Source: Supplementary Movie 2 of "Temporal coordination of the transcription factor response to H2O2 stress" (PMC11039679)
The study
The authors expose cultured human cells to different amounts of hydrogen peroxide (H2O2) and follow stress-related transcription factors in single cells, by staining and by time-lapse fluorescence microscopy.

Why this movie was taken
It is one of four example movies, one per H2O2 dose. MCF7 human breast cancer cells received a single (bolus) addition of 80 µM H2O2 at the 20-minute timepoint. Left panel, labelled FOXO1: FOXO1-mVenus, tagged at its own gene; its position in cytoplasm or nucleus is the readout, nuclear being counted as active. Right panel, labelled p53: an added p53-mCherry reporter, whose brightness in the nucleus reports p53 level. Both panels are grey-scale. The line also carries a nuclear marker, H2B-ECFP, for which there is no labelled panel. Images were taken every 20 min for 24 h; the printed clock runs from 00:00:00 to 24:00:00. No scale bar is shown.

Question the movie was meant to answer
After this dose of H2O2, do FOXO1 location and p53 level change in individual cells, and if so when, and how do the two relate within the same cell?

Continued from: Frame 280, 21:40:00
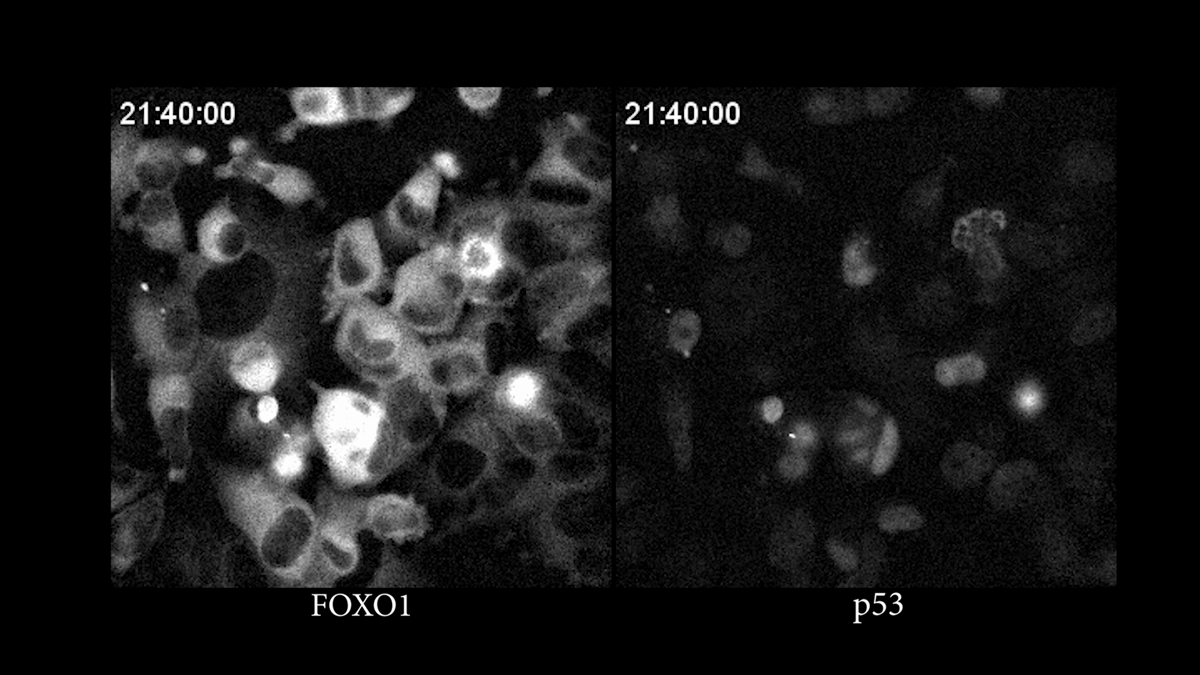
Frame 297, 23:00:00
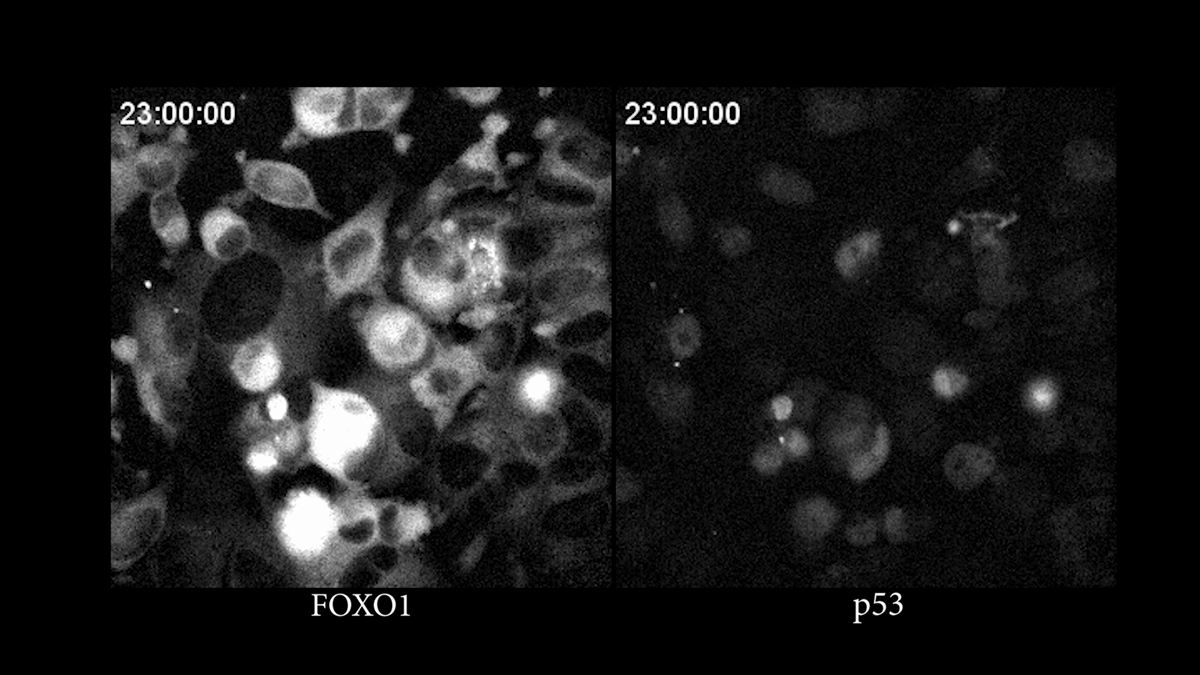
One lower-left cell loses its FOXO1 exclusion and then rounds up, while most neighbours keep FOXO1 cytoplasmic. Its nucleus is sharply empty through 22:20. By 22:40 nuclear FOXO1 has risen more than threefold, to slightly above the cytoplasm of the still-spread cell, leaving nucleolus-like holes, while p53 stays confined to the nucleus. By 23:00 the cell is a compact, intensely bright ball. Retained p53 argues against nuclear-envelope breakdown at mitotic entry. FOXO1 re-entry through an intact envelope, as AKT control fails in a stressed or dying cell, fits better, although overlying cytoplasm could add to it. The p53 signal stays modest until the nucleus compacts, so its later brightening need not be induction.

At upper right, the rim-bright p53 pieces collapse by 23:00 into a thin arc and a compact dot as the FOXO1 ring turns granular, strengthening the case for apoptosis or breakdown of an engulfed cell.

Of the two lower-right nuclei, one keeps its p53 outline while the other fades, so their rises part ways. The formerly blebbing cell smooths into a spindle, still p53-positive and FOXO1-excluding. The dying cell's neighbour compacts its two-lobed nucleus again, which it has reversed before.

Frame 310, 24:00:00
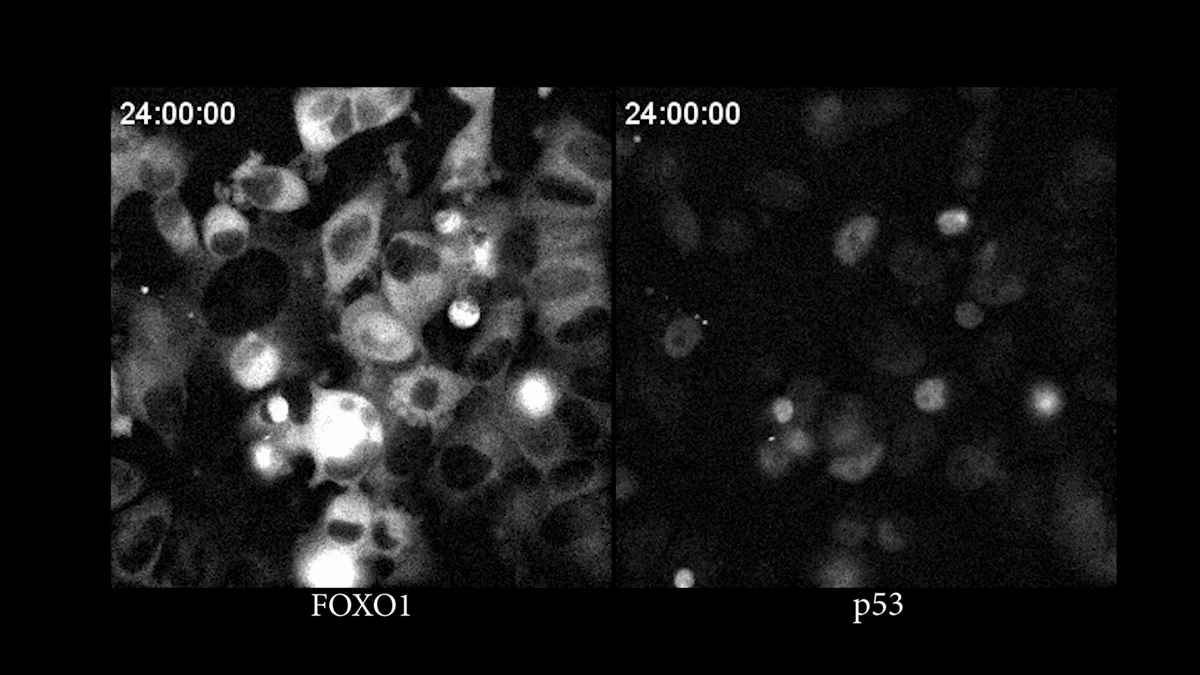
The movie ends with FOXO1 cytoplasmic in most cells, without a second coordinated entry, and p53 uneven and mostly low. At this dose FOXO1 answered first where it answered at all, with a pulse over by about 3 hours in most cells. A slower p53 rise followed while FOXO1 was out, then individually timed fluctuations. Cells that never clearly admitted FOXO1 raised p53 too, and early, so FOXO1 entry is not needed for it. This order does not show that one causes or blocks the other.

Death continues at upper right: the p53-bright arc and dot gather into a compact oval, and the granular FOXO1 ring breaks into lumps. A fragment weakly p53-positive rounds into a FOXO1-bright ball by 24:00, probably an apoptotic body.

The rounded lower-left cell drifts outward and blurs without dividing, which favours detachment over mitosis. The dying cell's neighbour respreads with an oval, FOXO1-free nucleus, and the formerly blebbing cell persists, so high p53 did not doom either within 24 hours. An upper-left spindle cell blebs while excluding FOXO1; its fate is unknown.

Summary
Two restraints hold stress responses down in these MCF7 cells: from other work, AKT and 14-3-3 keep FOXO1 cytoplasmic, while MDM2 keeps p53 scarce. At 00:00 most cells exclude FOXO1 from the nucleus and have little p53, except four already bright nuclei. After peroxide at 00:20, FOXO1 leaks into a minority of nuclei from 00:40 and fills most by 01:20-01:40, though an upper-central group and a few others never clearly admit it. It returns to the cytoplasm mainly between 02:00 and 02:40, probably as peroxide is cleared and AKT control recovers.

Reporter p53 rises from about 02:40 in the first cells, is clear in many by 04:00 and peaks around 05:20-06:00 at about three times the starting summed nuclear signal. It fades at different times, mostly from 06:20 to 09:20, probably through MDM2 feedback. Further, individually timed rises follow from about 10:20, without coordinated FOXO1 re-entry. One p53-rich central cell apparently dies from 08:40, and a p53-positive nucleus at upper right fragments after 20:00. Other p53-rich cells survive to 24:00, when FOXO1 is mostly cytoplasmic and p53 uneven and mostly low.

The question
Largely answered. Both factors change in individual cells, and rising p53 and nuclear FOXO1 are separated in time. The very large left nucleus shows the whole order: FOXO1 fills it at 01:40 and is gone by 02:00; p53 is faint at 04:00, peaks near 06:20 and is almost gone by 07:20. Cell-to-cell timing follows the same rule. Cells that never clearly admit FOXO1 raise p53 among the first (02:40-03:20), whereas two cells that release FOXO1 at 03:40 and 05:20 raise p53 only from about 05:20 and 06:40. High p53 itself does not keep FOXO1 out: three initially p53-bright cells admitted it. The companion movies fit: at 50 µM FOXO1 shows no lasting entry and p53 peaks near 03:00; at 100 µM FOXO1 stays in most nuclei until about 03:20-05:40 and p53 peaks near 10:00-11:00. Whether FOXO1's state, or the signalling behind it, delays p53 remains open without perturbation or an untreated control. Crowding, focus shifts and uneven reporter expression limit measurement.

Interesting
First, FOXO1 switches late and abruptly: the very large nucleus fills within one 20-minute step, an hour or more after peroxide, although the p53-bright cells fill more gradually first. This could mean a signalling threshold set by each cell's antioxidant capacity, which might also set when p53 is allowed to rise. Timing differences are clear, the cause is a guess. Imaging every minute with an H2O2 sensor and an AKT reporter, with peroxiredoxin knockdown, would test it.

Second, cells pulse p53 repeatedly and recover from deathlike shapes. The very large nucleus peaks near 06:20, 12:40 and 17:40, close to the roughly 5-hour period reported in damaged MCF7 cells (PMC4671655). A central cell blebs on and off from about 04:40 yet survives; its summed p53 peaks near 07:40 and again near 14:20, so its second brightening is more than compaction. Blebbing is likely reversible actomyosin contraction. ROCK inhibition with a caspase reporter would test that, and p53 normalised to H2B would separate compaction from induction.

Third, p53-positive, FOXO1-poor crescent nuclei wrap a FOXO1-bright body at the centre from about 13:00 and still flank it at 24:00. A crescent host nucleus is typical of entosis (PMC7563411), which occurs in MCF7 (PMC12524069), so this could be cell-in-cell engulfment, perhaps of a stressed neighbour. Confidence is moderate, since overlap is possible. Confocal stacks with membrane and lysosome markers, against untreated cells, would decide.

